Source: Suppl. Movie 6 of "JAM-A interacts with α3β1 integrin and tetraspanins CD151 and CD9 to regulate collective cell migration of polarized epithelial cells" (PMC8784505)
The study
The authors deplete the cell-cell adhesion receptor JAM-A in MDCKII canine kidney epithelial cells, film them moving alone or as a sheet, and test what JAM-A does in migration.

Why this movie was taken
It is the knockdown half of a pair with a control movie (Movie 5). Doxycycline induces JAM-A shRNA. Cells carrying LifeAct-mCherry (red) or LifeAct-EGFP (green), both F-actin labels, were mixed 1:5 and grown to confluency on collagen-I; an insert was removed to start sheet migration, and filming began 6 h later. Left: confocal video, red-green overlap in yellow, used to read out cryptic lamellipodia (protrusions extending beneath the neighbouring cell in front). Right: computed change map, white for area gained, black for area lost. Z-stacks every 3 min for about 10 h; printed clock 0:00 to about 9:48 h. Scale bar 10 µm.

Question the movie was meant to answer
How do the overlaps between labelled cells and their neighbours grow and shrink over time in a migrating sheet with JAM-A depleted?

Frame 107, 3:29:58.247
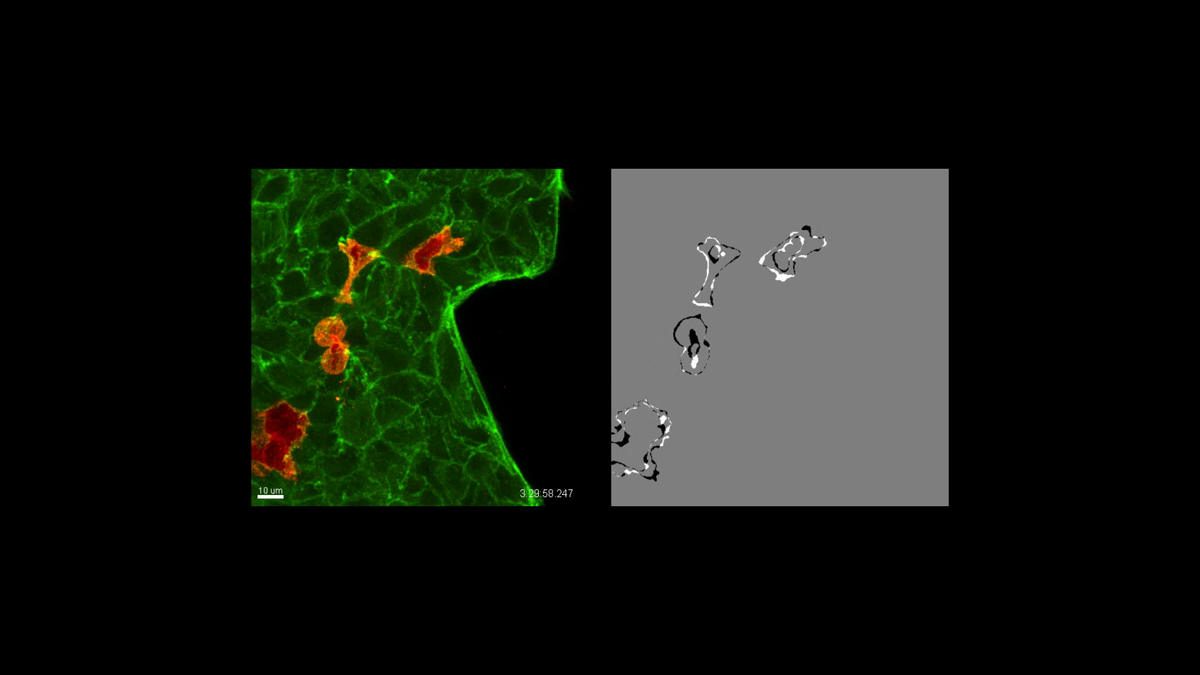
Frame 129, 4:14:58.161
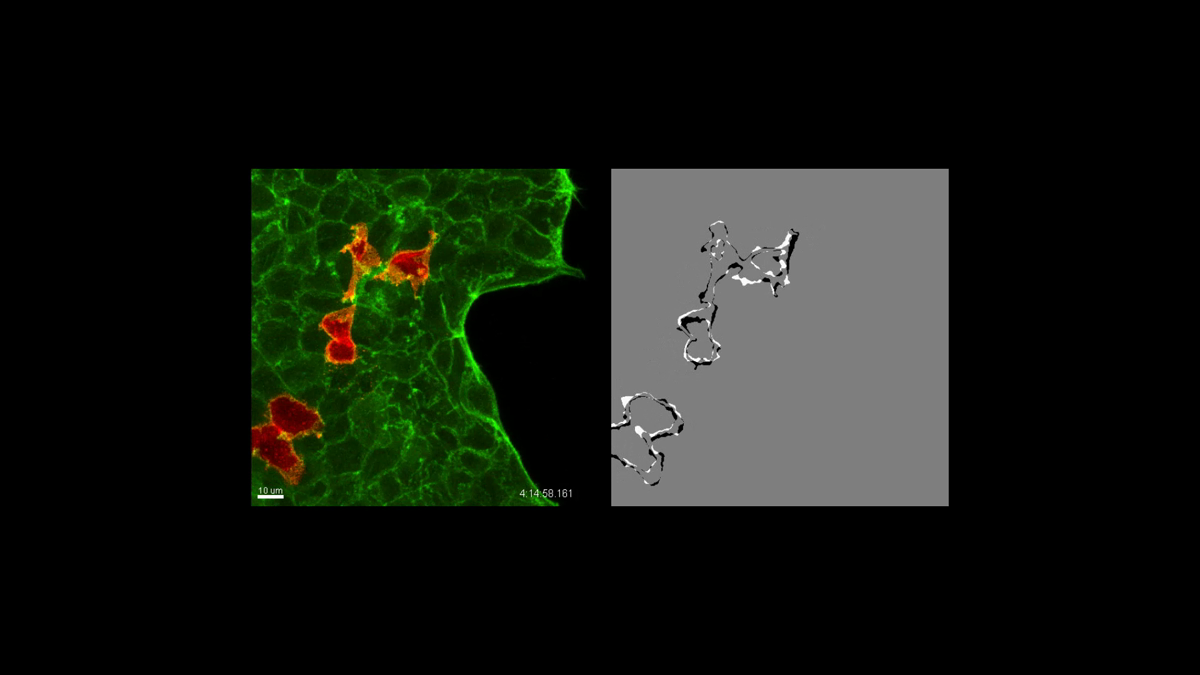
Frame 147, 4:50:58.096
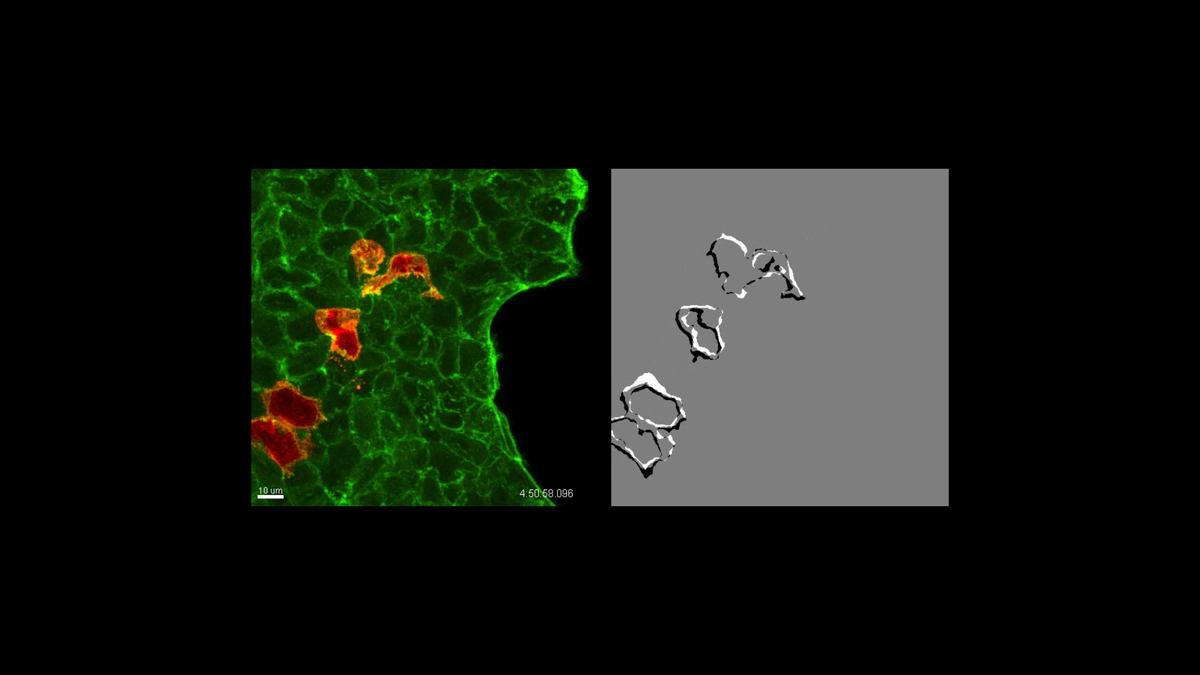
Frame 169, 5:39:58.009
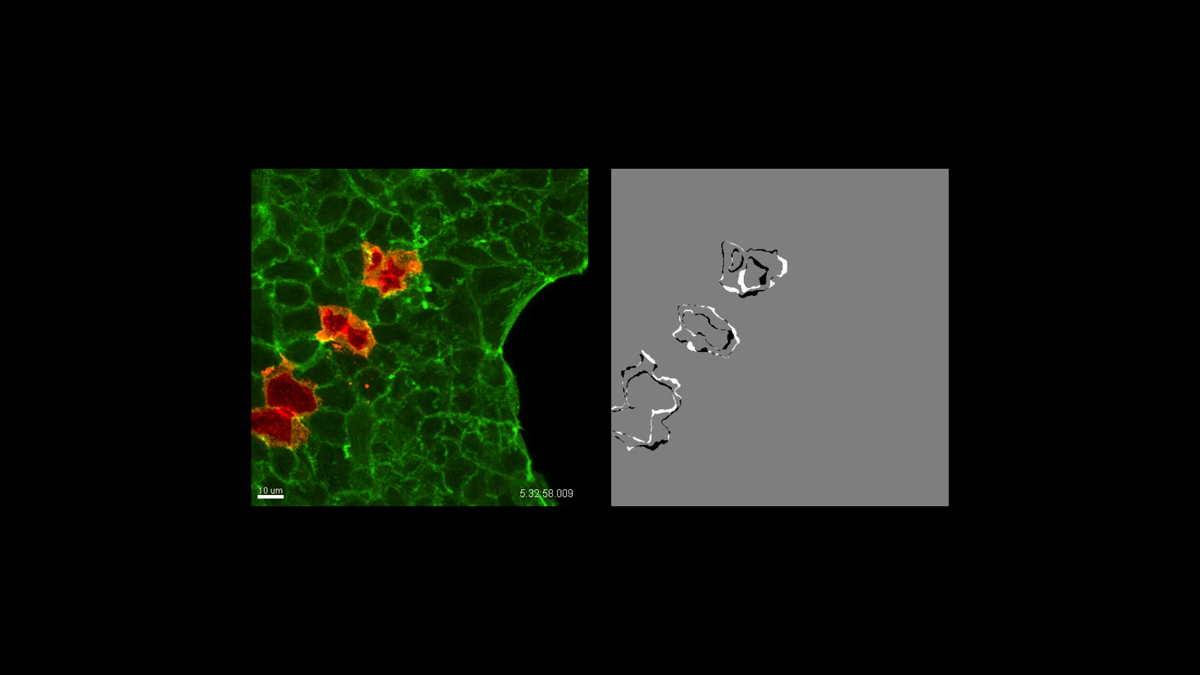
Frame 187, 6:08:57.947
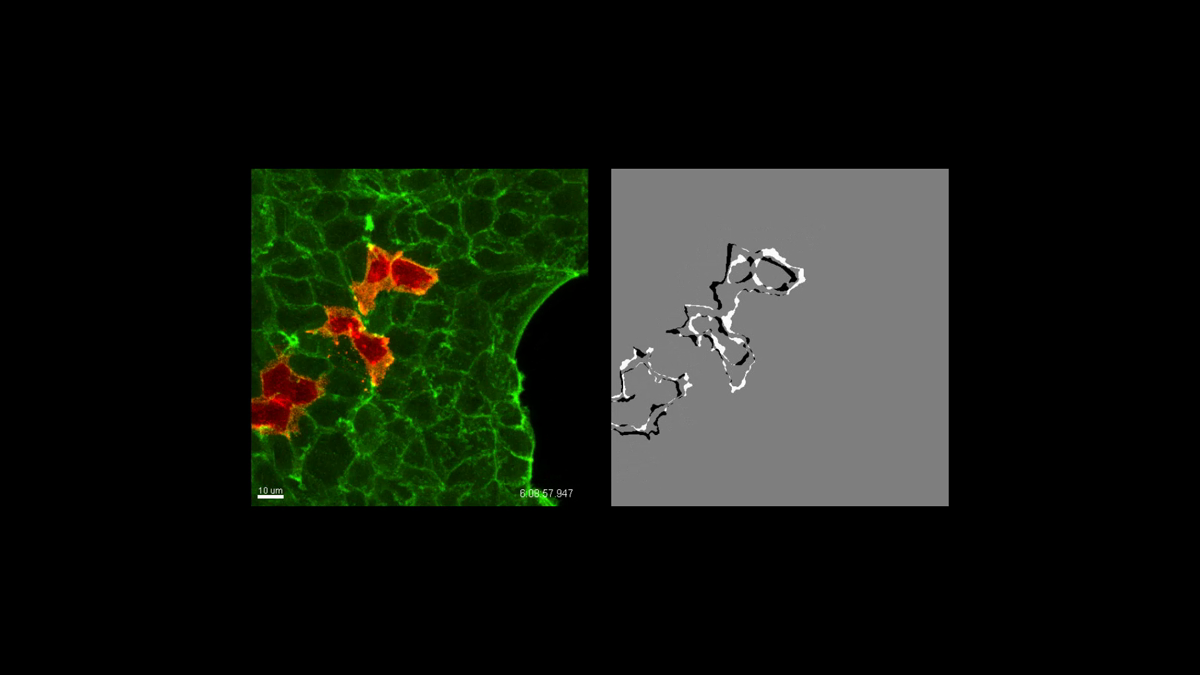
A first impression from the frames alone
Mitotic rounding produces overlap signal that resembles cryptic protrusion. Seen: the compact cell loses its overlap-free core when it rounds, divides, and regains core as the daughters respread. The core also breaks up or shrinks in the two farthest-back cells before each cleaves. Established: mitotic cells round and become taller, and neighbours can lie above or below the bulge. Inference: a projected two-label overlap partly reports cell height and cell-cycle stage. Any difference in division rate or cell height between control and knockdown could then look like a difference in cryptic lamellipodia.

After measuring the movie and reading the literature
Dividing cells inflate the cell overlap signal
In all seven cell divisions measured, the red cell's overlap with green neighbours rose as it rounded up, reaching at least 93% of its outline in five, so a measure meant for hidden crawling protrusions also responds to cell division, although this shifted the movie averages only slightly.

What could not be shown comes first. No z-slices are supplied, so the position of the green signal, below or above a rounded red cell, is untested. A measurement meant to detect a bright, advancing neighbour edge found none. Active ingrowth therefore remains an inference.

What is seen is simple. In interphase most red cells in this MDCK sheet keep a green-free core ringed by overlap with green neighbours. When the compact cell rounds, its core falls from 732 px to 2 px between frames 74 and 83, overlap reaches 1.00 of its outline through cleavage, and it returns to 0.69 as the daughters spread. Across three movies I measured seven divisions: overlap rose in seven of seven, reached at least 0.93 in five and 1.00 in three. The two weaker ones are the rear cells, where cores shrink or break up but persist and the boxes include other red cells. Control and knockdown both show it, so it is not a JAM-A effect. The return was seen in two of three events with enough film; one control cell stayed at 0.90.

Red leakage is excluded in the compact cell. The signal is not specific to mitosis: 61 of 554 component-frames outside known main-movie mitoses also exceed 0.95. Loss of basal area, by rounding or squeezing, is the broader explanation. MDCK cells are known to round apically, and in organoids mitotic cells vanish from the basal plane and reinsert. Continuous green bundles across a rounded control cell fit neighbours lying below, but do not prove it.

The authors' own Movie 4 mask fills as a cell divides, 0.49 to 1.00. Their analysis Methods average the whole film without a stated exclusion of dividing cells, and Figs 3 and 6 do not mark any.

The consequence is small here. Removing visible divisions lowers overlap per outline by about 8% in Movie 4, 2.8% in Movie 6 and 1.0% in control Movie 5; gain and loss fall by 3.1 and 3.7% in Movie 6 and by 0.3 and 0.5% in Movie 5. Because division adds more to the knockdown value, it works against the published reduction in this pair. One pair cannot speak for 40 videos per group, and the boxes were drawn by hand.

The observation is confirmed. The interpretation is partly supported: division does enter the overlap readout, but there is no evidence that it creates the reported knockdown difference. What is new is a modest measured caution for this assay.

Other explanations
1) The bulge simply overhangs unmoved neighbours. For: smooth speckled rims in the rear cells; the negative edge test. Against: the core, which had no green before, fills completely in 3 of 7. As sole cause 0.2; as contributor likely. 
2) Neighbours spread above the rounded cell. For: a projection cannot exclude it. Against: known apical rounding. 0.1. 
3) Red leakage or display scaling. For: red and green correlate inside the rounded cell (0.64-0.69), though interphase frames give about 0.45-0.7. Against: equally bright red core pixels without green. 0.03. 
4) True cryptic lamellipodia of the labelled cell. Against: its outline is round and smaller (1856 to 1534 px, frames 74-83) while overlap grows. 0.03. 
5) Not division but loss of basal area in general. For: squeezed cells give the same signal (61 of 554 component-frames). This is a broader form of the same account, and is likely true: 0.7. 
6) Division bias explains the published effect. Boxing out divisions changes gain/loss by -3.1/-3.7% in knockdown Movie 6 and -0.3/-0.5% in control Movie 5: wrong direction in this pair. 0.05; untested in the 40 videos per group.

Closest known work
Nearest, PMC12324399 (opened): in mouse intestinal organoids (33 divisions) and a vertex model the mitotic cell shrinks and disappears from the basal plane, neighbours meet, and daughters reinsert. Same basal sequence; differs in tissue, no migrating sheet, no overlap assay. 
PMC4696517 (opened): MDCK cells round apically and gain about 5 µm; passages read do not report neighbours filling beneath. 
PMC11744050 (opened): apical rounding in MDCK and alpha-catenin; the schematic shows mitotic cells on neighbours' membranes; no overlap assay. 
Abstract only: PMC7810754 (neighbour basal lamellipodia at apoptotic extrusion); PMC4560831 (JAM-A and mitotic spindle orientation). 
Left as new: the size of the effect of division on a two-colour cryptic-lamellipodia readout, from 7 events in 3 movies.

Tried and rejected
Red leakage was rejected. 'Core loss is unique to mitosis' was rejected (61 of 554 component-frames outside mitosis). 'Complete core loss in every division' was rejected (3 of 7). 'Always reverses' was rejected (Movie 5 upper stays at 0.90). An actin-bright closing edge, described by eye in checks, was not borne out by measurement. First loss-pixel values were inflated by panel edges and replaced. First crops missed the cells. The compact-cell track merges with other cells later and was not used after frame 129. Exclusion used hand-drawn boxes; other divisions, such as early ones at the left of Movie 4, may be missed and some boxed area is interphase.

